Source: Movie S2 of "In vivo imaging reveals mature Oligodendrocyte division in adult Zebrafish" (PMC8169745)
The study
The authors use adult zebrafish to ask what part mature oligodendrocytes, the myelin-forming cells, play when the optic nerve is remyelinated after injury. They combine optic nerve crush, optic nerve transplantation and live imaging.

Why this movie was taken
A segment of optic nerve from an adult olig2:eGFP donor was grafted into the cut optic nerve of an unlabelled AB/WT host, so that only donor-derived olig2+ cells are green and single cells can be followed. About 3 months later the host's left optic nerve was exposed through the right orbit and filmed by confocal microscopy in the living, anaesthetised fish. The authors describe the filmed cell as a complex oligodendrocyte with its processes parallel to the nerve. The eyeball is towards the bottom of the frame. Each image is a stack of 23 optical slices 1 µm apart, taken about every 1 min; the printed clock runs from 00:00:00 to 00:08:54 (read as h:min:s). Scale bar 10 µm.

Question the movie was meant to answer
How do the cell body and processes of a donor-derived olig2+ cell in the host nerve behave over several minutes?

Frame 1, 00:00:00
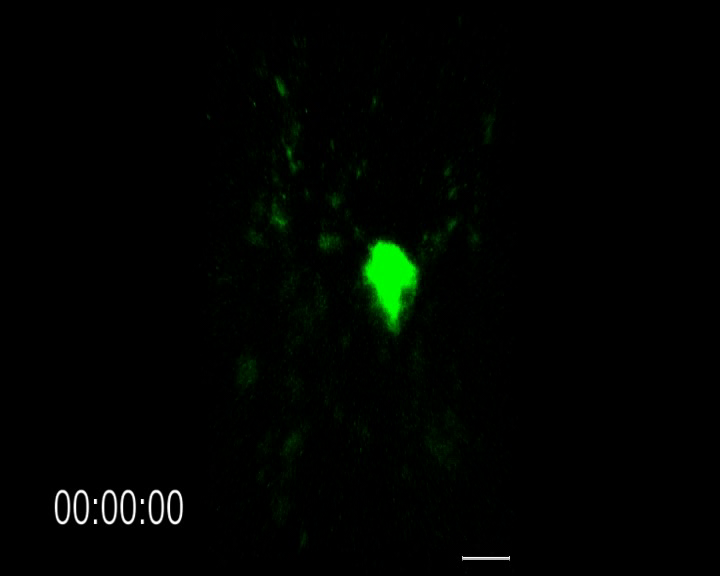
A donor-derived oligodendrocyte has persisted in the host optic nerve for about three months after grafting, and its cell body, filled with olig2:eGFP, is the dominant labelled structure. The nerve carries retinal ganglion cell axons from the eye to the brain. Oligodendrocytes extend processes to these axons and wrap them in myelin, which speeds conduction and supports the axon. Zebrafish, unlike mammals, regrow these axons after injury, and the new axons must be remyelinated, either by oligodendrocytes that survived or by new ones made from precursors. Because the host is unlabelled, eGFP marks donor origin; it reports cytoplasm, not myelin, and olig2 is also active in precursors, so the authors' identification as a mature cell rests on morphology.

At this moment the soma is compact, about 11 µm wide, and drawn out into a thick taper pointing toward the eye, roughly 13 µm overall (the picture is stretched along the nerve, so lengths in that direction are corrected for it). Around it lie faint patches and short streaks, many elongated along the nerve, as expected of thin processes following axons. Their links to the soma are mostly too dim to trace, so some may belong to other donor cells or be background. The movie will test whether soma and processes hold still or remodel within minutes; one frame cannot tell.

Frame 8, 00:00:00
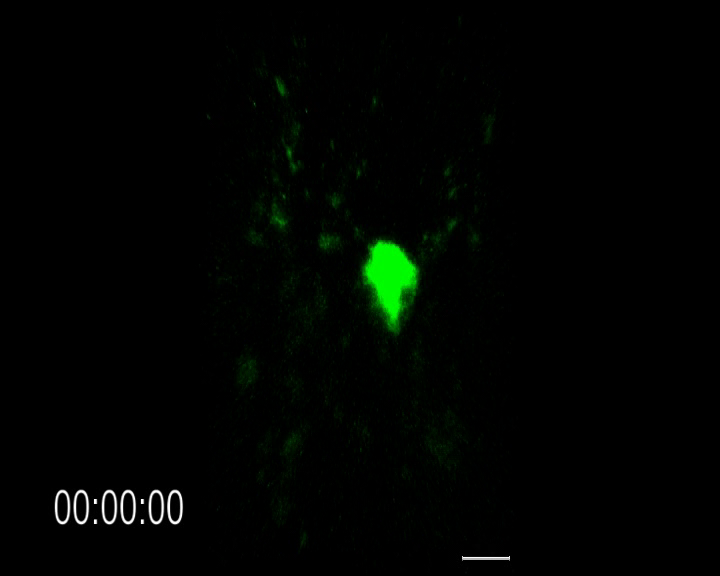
No biological time has passed: the clock still reads 00:00:00 and the oligodendrocyte's soma, its eye-directed taper and the surrounding faint streaks are all identical, so this is the same image stack shown again. The match therefore says nothing yet about whether the cell is stable; that test begins with the next stack, about a minute on.

The held view does allow one refinement. On the side away from the eye, dim, broken trails of eGFP diverge from near the soma's two shoulders, the clearer one ending in a short streak. These are the best candidates for processes belonging to this cell, probably thin branches holding too little cytoplasmic eGFP to appear continuous beside the bright soma. If so, they would leave the soma obliquely before turning along the axons, but the connection is still inferred.

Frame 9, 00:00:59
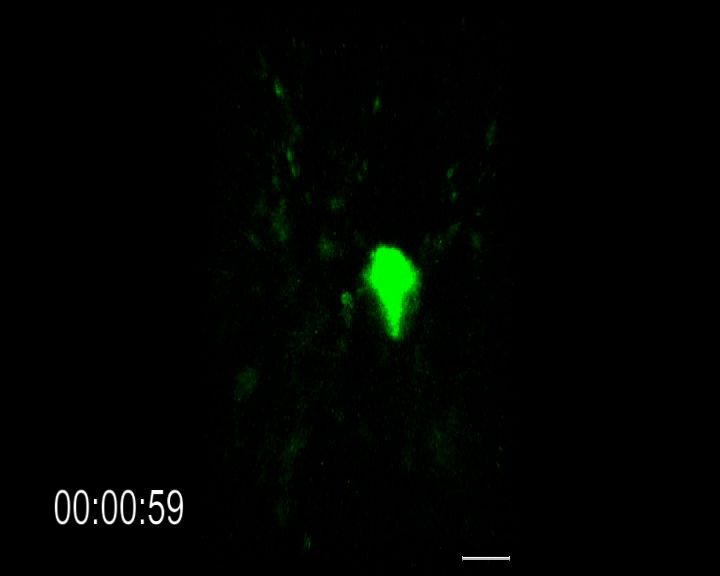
A small eGFP-filled body has appeared beside the oligodendrocyte within a minute, possibly the first sign that its processes are active. It is a rounded head about 2 µm wide with a fainter tail running toward the eye, roughly 4 µm from the flank of the soma, where little signal was visible before. A dim stub on the soma now points toward it, so it may be a swelling or tip on a thin branch, newly extended or newly filled with cytoplasm. In zebrafish larvae, oligodendrocytes that have not yet made myelin extend and retract processes on this time scale, and blocking actin polymerisation slows them (PMC11150666); whether a mature adult cell does the same is not known from that work. The gap is not bridged, however, and a process from another donor cell, or one shifted into the imaged depth, would look similar.

The soma keeps its shape and taper. It shifts up to 1 µm toward the eye and most neighbouring streaks shift the same way by about half a micron, so the nerve probably moved rather than the cell migrating.

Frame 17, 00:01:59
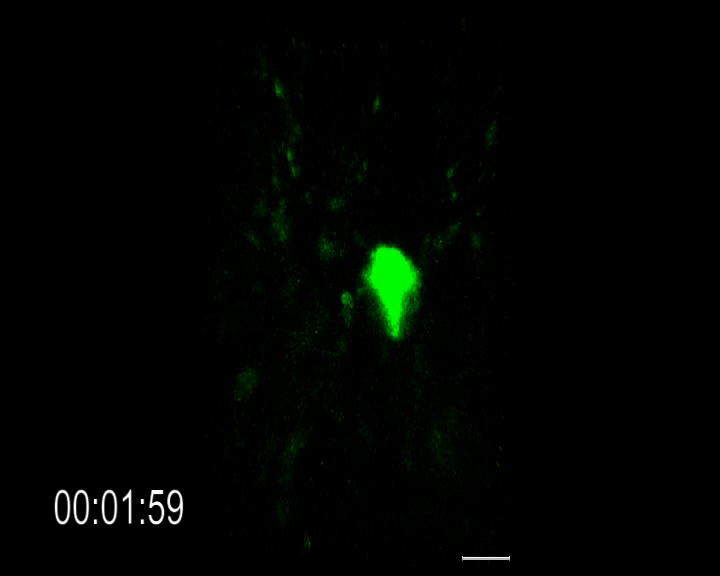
The oligodendrocyte shows no detectable change in this view. Its soma, eye-directed taper, the dim stub on its flank and the small eGFP-filled body beside it keep the same shape and place, as do the streaks farther along the nerve. Even the finest background specks match, which a newly acquired stack should not reproduce, so the clock may have advanced before the image refreshed, and this match is weak evidence that the cell really held still for a minute.

The small body therefore still rests on a single independent observation. If it persists in stacks that are clearly new, a process swelling or tip held in place, perhaps by contact with an axon, becomes more likely; if it vanishes or jumps, a rapidly probing branch or a shift in imaged depth would fit better. The gap to the soma remains unbridged, so its ownership is still unsettled.

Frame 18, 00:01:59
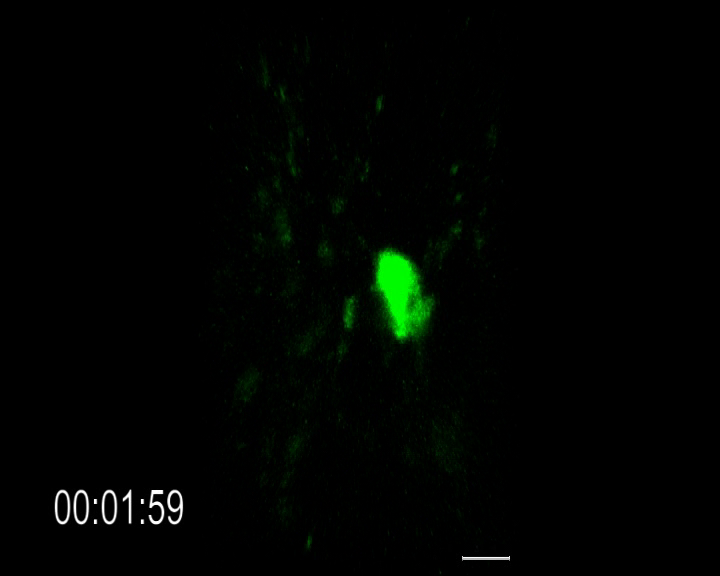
The oligodendrocyte has probably pushed out a broad protrusion from the flank of its eye-directed taper, on the side opposite the small body. Where there was only a faint rim a stack earlier, an eGFP-filled lobe about 6 µm long now reaches roughly 3 µm beyond the old outline. It is dimmer than the soma, so it probably holds a thinner layer of cytoplasm. Growth this fast would fit actin-driven protrusion or cytoplasm flowing into an existing process. The soma has meanwhile narrowed from about 11 to 9 µm, losing its opposite shoulder. That may be cytoplasm shifting across, but a slight rotation or change in depth could contribute; the common drift of neighbouring streaks, under 1 µm, cannot explain the lobe.

The small body persists, now a rod about 4 µm long aligned with the nerve, while the stub facing it has shrunk. This fits a process spreading along an axon, but no link to the soma is visible.

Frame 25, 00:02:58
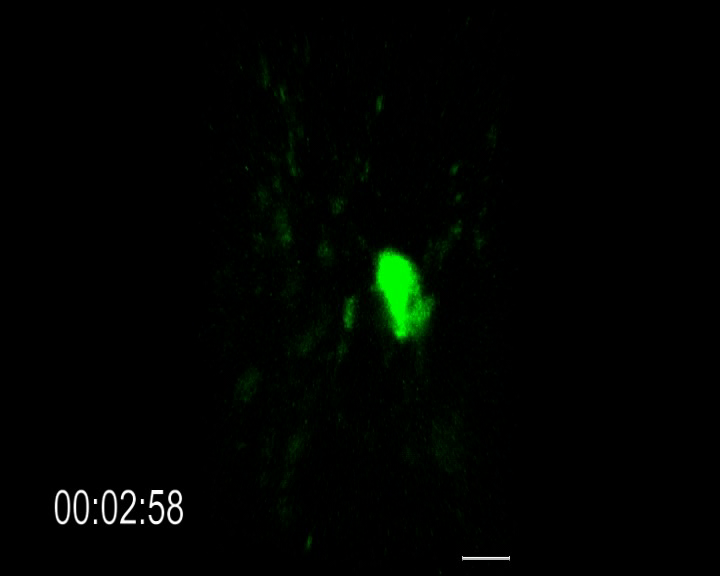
The oligodendrocyte shows no new behaviour: its narrowed soma, the dimmer lobe on the flank of its eye-directed taper and the separate eGFP-filled rod all keep their shape and place. Even the faint speckle between the neighbouring streaks still matches although the clock has advanced about a minute, so this is very probably the earlier stack still on display, not proof that the cell held still. The same lag occurred at 00:01:59, which strengthens the view that the apparent pause noted then carried no information about stability.

The lobe therefore still rests on one independent stack. If it persists or extends in the next one, a real protrusion filling with cytoplasm becomes more likely; if it withdraws while the soma regains its lost shoulder, a brief exploratory protrusion or a reversible tilt of the cell in the living nerve would both fit.

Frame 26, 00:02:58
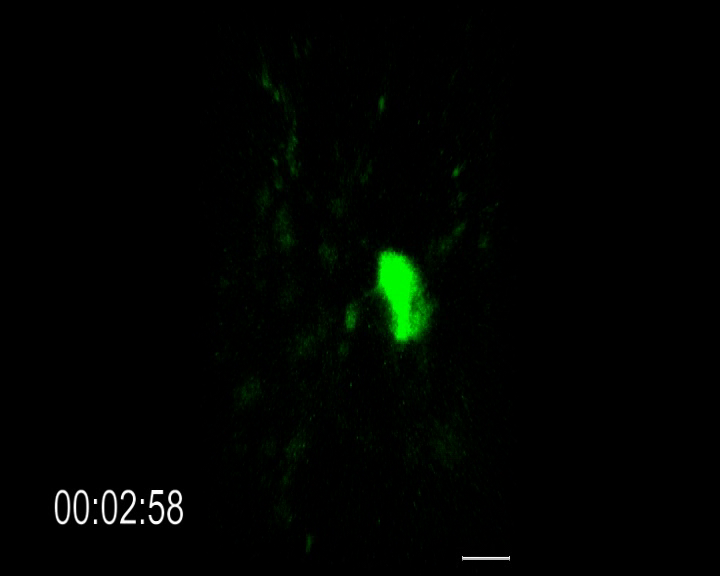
The oligodendrocyte keeps its new lobe in what is clearly a fresh stack, since the background speckle has changed, so the lobe is not a one-stack artefact. It reaches about as far from the soma as before, but the dark notch between it and the eye-directed taper has largely filled with eGFP, and the tip is blunter. Outward growth has therefore slowed, and the protrusion is probably merging with the cell body as cytoplasm flows in. A slight tilt of the cell could still contribute, because the soma has not regained its lost shoulder.

On the opposite flank, the stub has become a thin thread about 3 µm long, angled toward the separate rod and leaving only a faint gap of about 2 µm. This strengthens the idea that the rod is this cell's own process, joined by a neck too thin to show steadily. The rod itself is slightly shorter, so the earlier suggestion of spreading along an axon gains no support. The neighbouring streaks share only a small drift.

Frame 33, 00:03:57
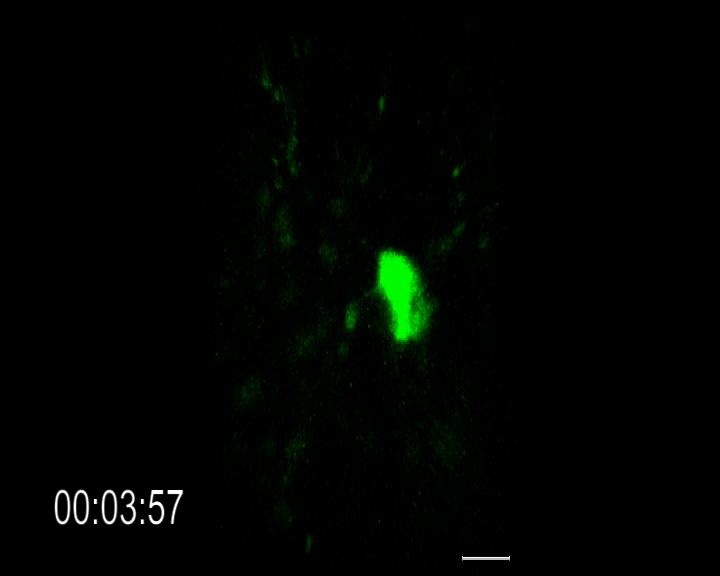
The oligodendrocyte shows no new behaviour here: its soma, the partly filled lobe beside the eye-directed taper, the thin thread on the opposite flank and the separate eGFP-filled rod all match the previous view. The background speckle matches too, so this is very probably the 00:02:58 stack still displayed under a newer clock reading, as happened twice before, and it does not show that the cell rested for a minute.

The evidence therefore still comes from four independent stacks. The small body or rod appears in three of them and the lobe in two, so both last at least about a minute. The thread reaching toward the rod is clear in only one. If the next stack shows it bridging the remaining gap, the rod is probably this cell's own process; if the thread shrinks while the rod stays, a neck of fluctuating thickness or a separate donor process would both remain possible.

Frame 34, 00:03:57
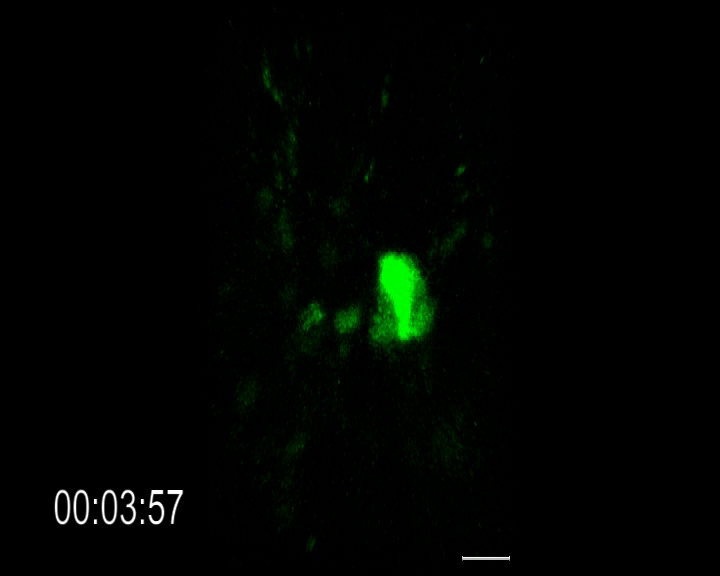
The oligodendrocyte has now extended a second lobe, on the flank facing the separate rod, so it is spreading on both sides of its eye-directed taper. In this clearly new stack, eGFP fills an area that was nearly dark, reaching about 5 µm from the taper, while the earlier lobe persists. Both lobes are dimmer than the soma, as thin cytoplasmic sheets would be, probably driven by actin. Spreading on both flanks weakens my earlier idea that cytoplasm simply shifted across the cell, and a simple tilt.

The thread is no longer distinct; the new lobe may have absorbed it or it may have withdrawn. The rod has become a rounder patch about 5 µm wide, and a second patch has brightened beyond it. Together they form a row across the nerve, perhaps swellings on one branch, which argues against the rod spreading along an axon. Dark gaps of about 2 µm remain, so another donor cell is possible. Neighbouring streaks shift only about 1 µm, too little to explain these changes.

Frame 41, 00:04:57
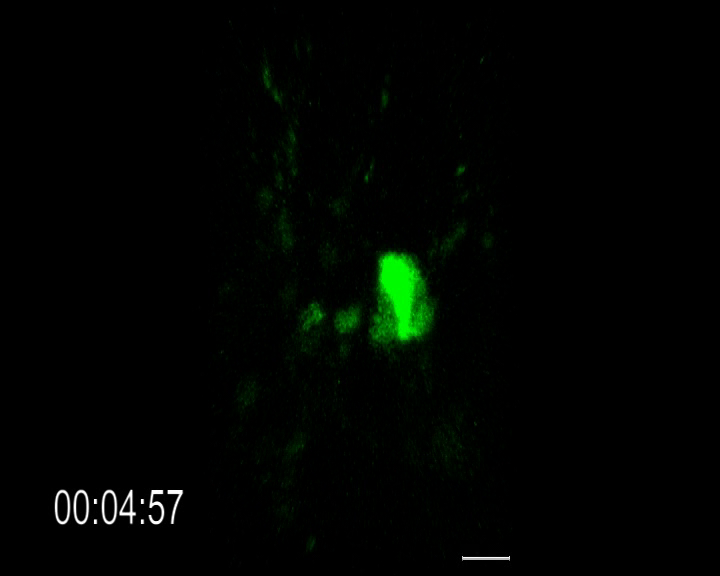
The oligodendrocyte shows no new behaviour: its soma, the dimmer lobes on both sides of the eye-directed taper and the two patches lying in a row across the nerve are unchanged. The background speckle also matches, so this is very probably the 00:03:57 stack still on display under the 00:04:57 clock, and it does not show that the cell paused.

Five independent stacks now support the account. The first lobe appears in three of them, so it has lasted about two minutes, longer than a brief flicker of the cell edge. The second lobe appears in only one. If both lobes persist in the next stack, sustained spreading of thin cytoplasm around the taper becomes more likely; if one shrinks as the other grows, alternating protrusion and withdrawal, or rocking of the cell within the living nerve, would fit better. The patches still have no visible link to the soma, so whether they are its processes remains open.

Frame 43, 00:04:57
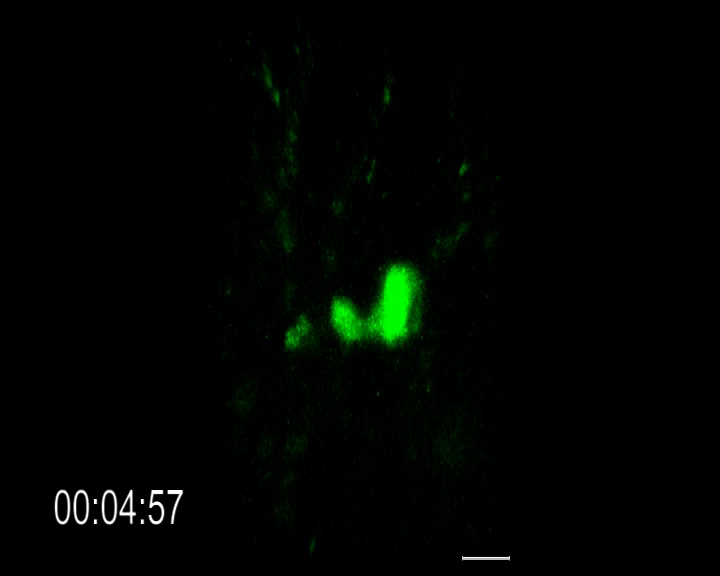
The oligodendrocyte now appears joined to the neighbouring patch: a dim eGFP bridge, where the second lobe had spread, spans what was a dark gap of about 2 µm. In this clearly new stack the patch is also brighter and longer, about 7 µm, while soma and taper lose about as much eGFP signal as the patches gain, so the total rises only about 2%. That balance fits cytoplasm moving out of the soma through a widened neck, so the patch is probably part of this cell. Saturation of the soma makes the balance approximate, and overlap at different depths within the stack could mimic a join.

The first lobe has meanwhile shrunk to a thin rim, and the soma and taper have become one even column about 8 µm wide, its end away from the eye nearly 2 µm shorter. The spreading was therefore not sustained on both flanks; one side withdrew as the other connected, as actin-driven remodelling with cytoplasm flow could produce. Cell rocking, or a second cell sliding out from beside or beneath this one, could also contribute. The outer patch moved about 4 µm, away from the soma and toward the eye, while neighbouring streaks shifted 1 µm or less; its link remains unproven.

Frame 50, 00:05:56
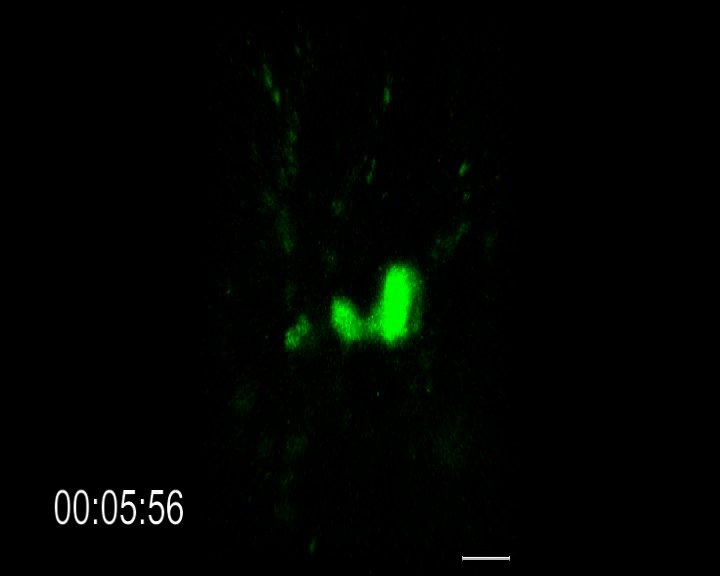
The oligodendrocyte shows no new behaviour: the even column of soma and taper, the dim eGFP bridge to the neighbouring patch and the separate outer patch all keep their shape and place. The background speckle matches too, so this is very probably the 00:04:57 stack still displayed under the 00:05:56 clock, and the match is no evidence that the bridge is stable.

Six independent stacks now carry the account. The neighbouring body appears in five of them, so it is a lasting structure whose shape and brightness vary from minute to minute, whereas the bridge appears in only one. If the bridge persists in the next stack, a continuous cytoplasmic neck to this cell's own process becomes more likely. If it breaks while the patch stays bright, a neck of fluctuating thickness or chance overlap with another donor process would both remain possible.

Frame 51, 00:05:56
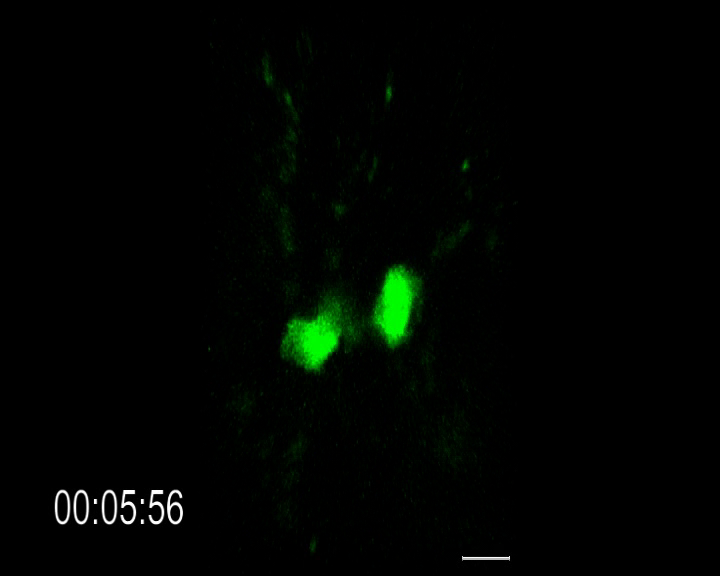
The oligodendrocyte's bridge to the neighbouring patch has thinned to a faint haze, while eGFP has built up sharply farther out. In this clearly new stack a body about 11 by 8 µm, with a core as bright as the soma, covers the place of the small outer patch and reaches the edge of the inner one, which has faded to part of the haze. One reading is that cytoplasm, or the inner patch itself, moved outward along a branch, filling its far end and emptying the neck. Neighbouring streaks shift 1 µm or less, so movement of the whole nerve cannot explain it.

The size of the gain complicates this. The column of soma and taper loses about 15% of its signal, mainly from its flank, but the total rises by about a fifth. Because the column's core is saturated, a larger loss there would be hidden. A second eGFP-filled cell, moving through the nerve or rising into the imaged depth, would fit as well. So might a cell body pinching off from this one, as in a division, although no nuclear marker is present to show it.

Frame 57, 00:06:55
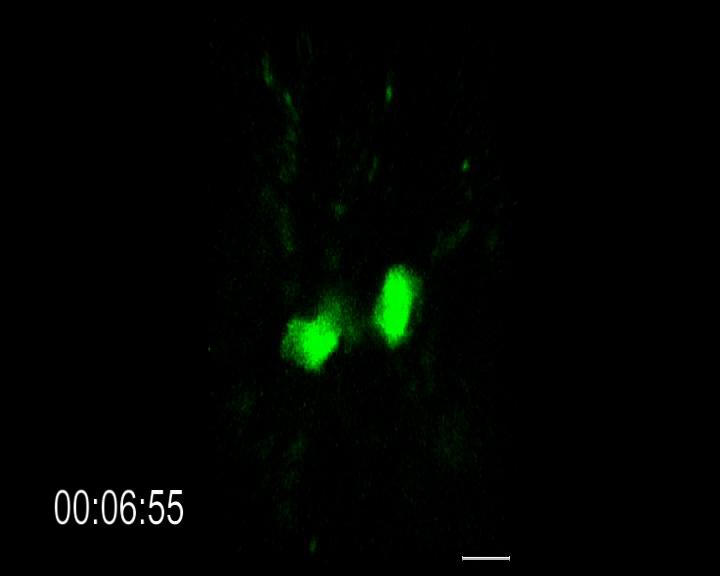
The oligodendrocyte shows no new behaviour: the column of soma and taper, the bright body that replaced the outer patch and the diffuse haze between them are unchanged. The background speckle matches as well, so this is very probably the 00:05:56 stack still displayed under the 00:06:55 clock, and it does not show that the bright body is stable.

Seven independent stacks now carry the account, and the bright body appears at this strength in only one. The next fresh stack should help to separate the explanations. If the body persists or grows while the column dims or shrinks, transfer of cytoplasm along a branch becomes more likely. If it stays compact and as bright as a soma while the column keeps its size, a second donor-derived cell would fit better. If it vanishes within a minute, a shift in imaged depth or a very brief surge of cytoplasm would both remain possible.

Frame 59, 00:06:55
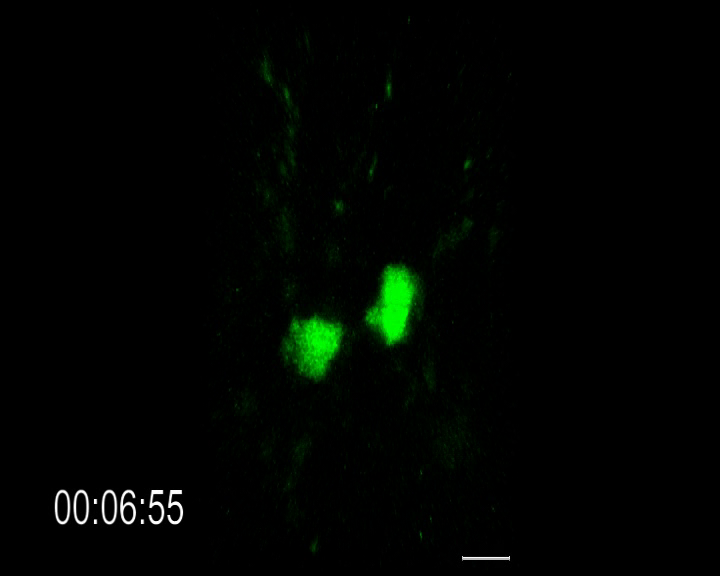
The oligodendrocyte pushes out a new small lobe from the flank facing the bright body, while that body persists and rounds up. In this clearly new stack the lobe reaches about 3 µm beyond the column of soma and taper, near where the bridge had been. It could be a fresh protrusion or cytoplasm re-entering the stump of a branch.

The bright body is still soma-sized, about 12 by 10 µm, so a one-minute surge is unlikely. Its intense core has softened as eGFP evens out and its edge advances about 1 µm toward the eye. The haze between the two has almost disappeared, leaving a dark gap of about 5 µm, so the body may have drawn in that material. With the gap open and the column about the same size as a minute before, a separate cell body, either a second donor-derived cell or one pinched off from this one, now fits better than a filled branch, though transfer along an invisible neck or a change in depth remains possible. Neighbouring streaks shift about 1 µm or less.

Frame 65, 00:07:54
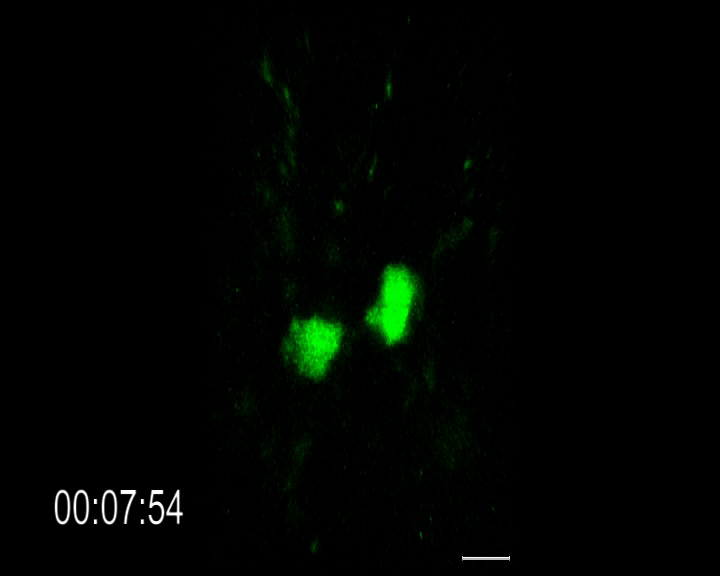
The oligodendrocyte shows no new behaviour: the column of soma and taper, its small flank lobe, the soma-sized bright body and the dark gap between them are unchanged. The background speckle also matches, so this is very probably the 00:06:55 stack still displayed under the 00:07:54 clock, and it does not show that either structure rested.

Eight independent stacks now carry the account; the bright body appears at full strength in two, the new lobe in one. A second cell crawling into place from a distance is unlikely, because the body gained its size and brightness within a minute, whereas a labelled daughter cell tracked in the retina in the same study averages only a few microns per minute at most. A second donor-derived cell would more plausibly have been brought into the imaged depth by local tissue movement, or have lain beside or beneath the first one from the start. Rapid cytoplasm transfer remains possible: the column did lose width and signal as the patch and then the body brightened, before the gap opened.

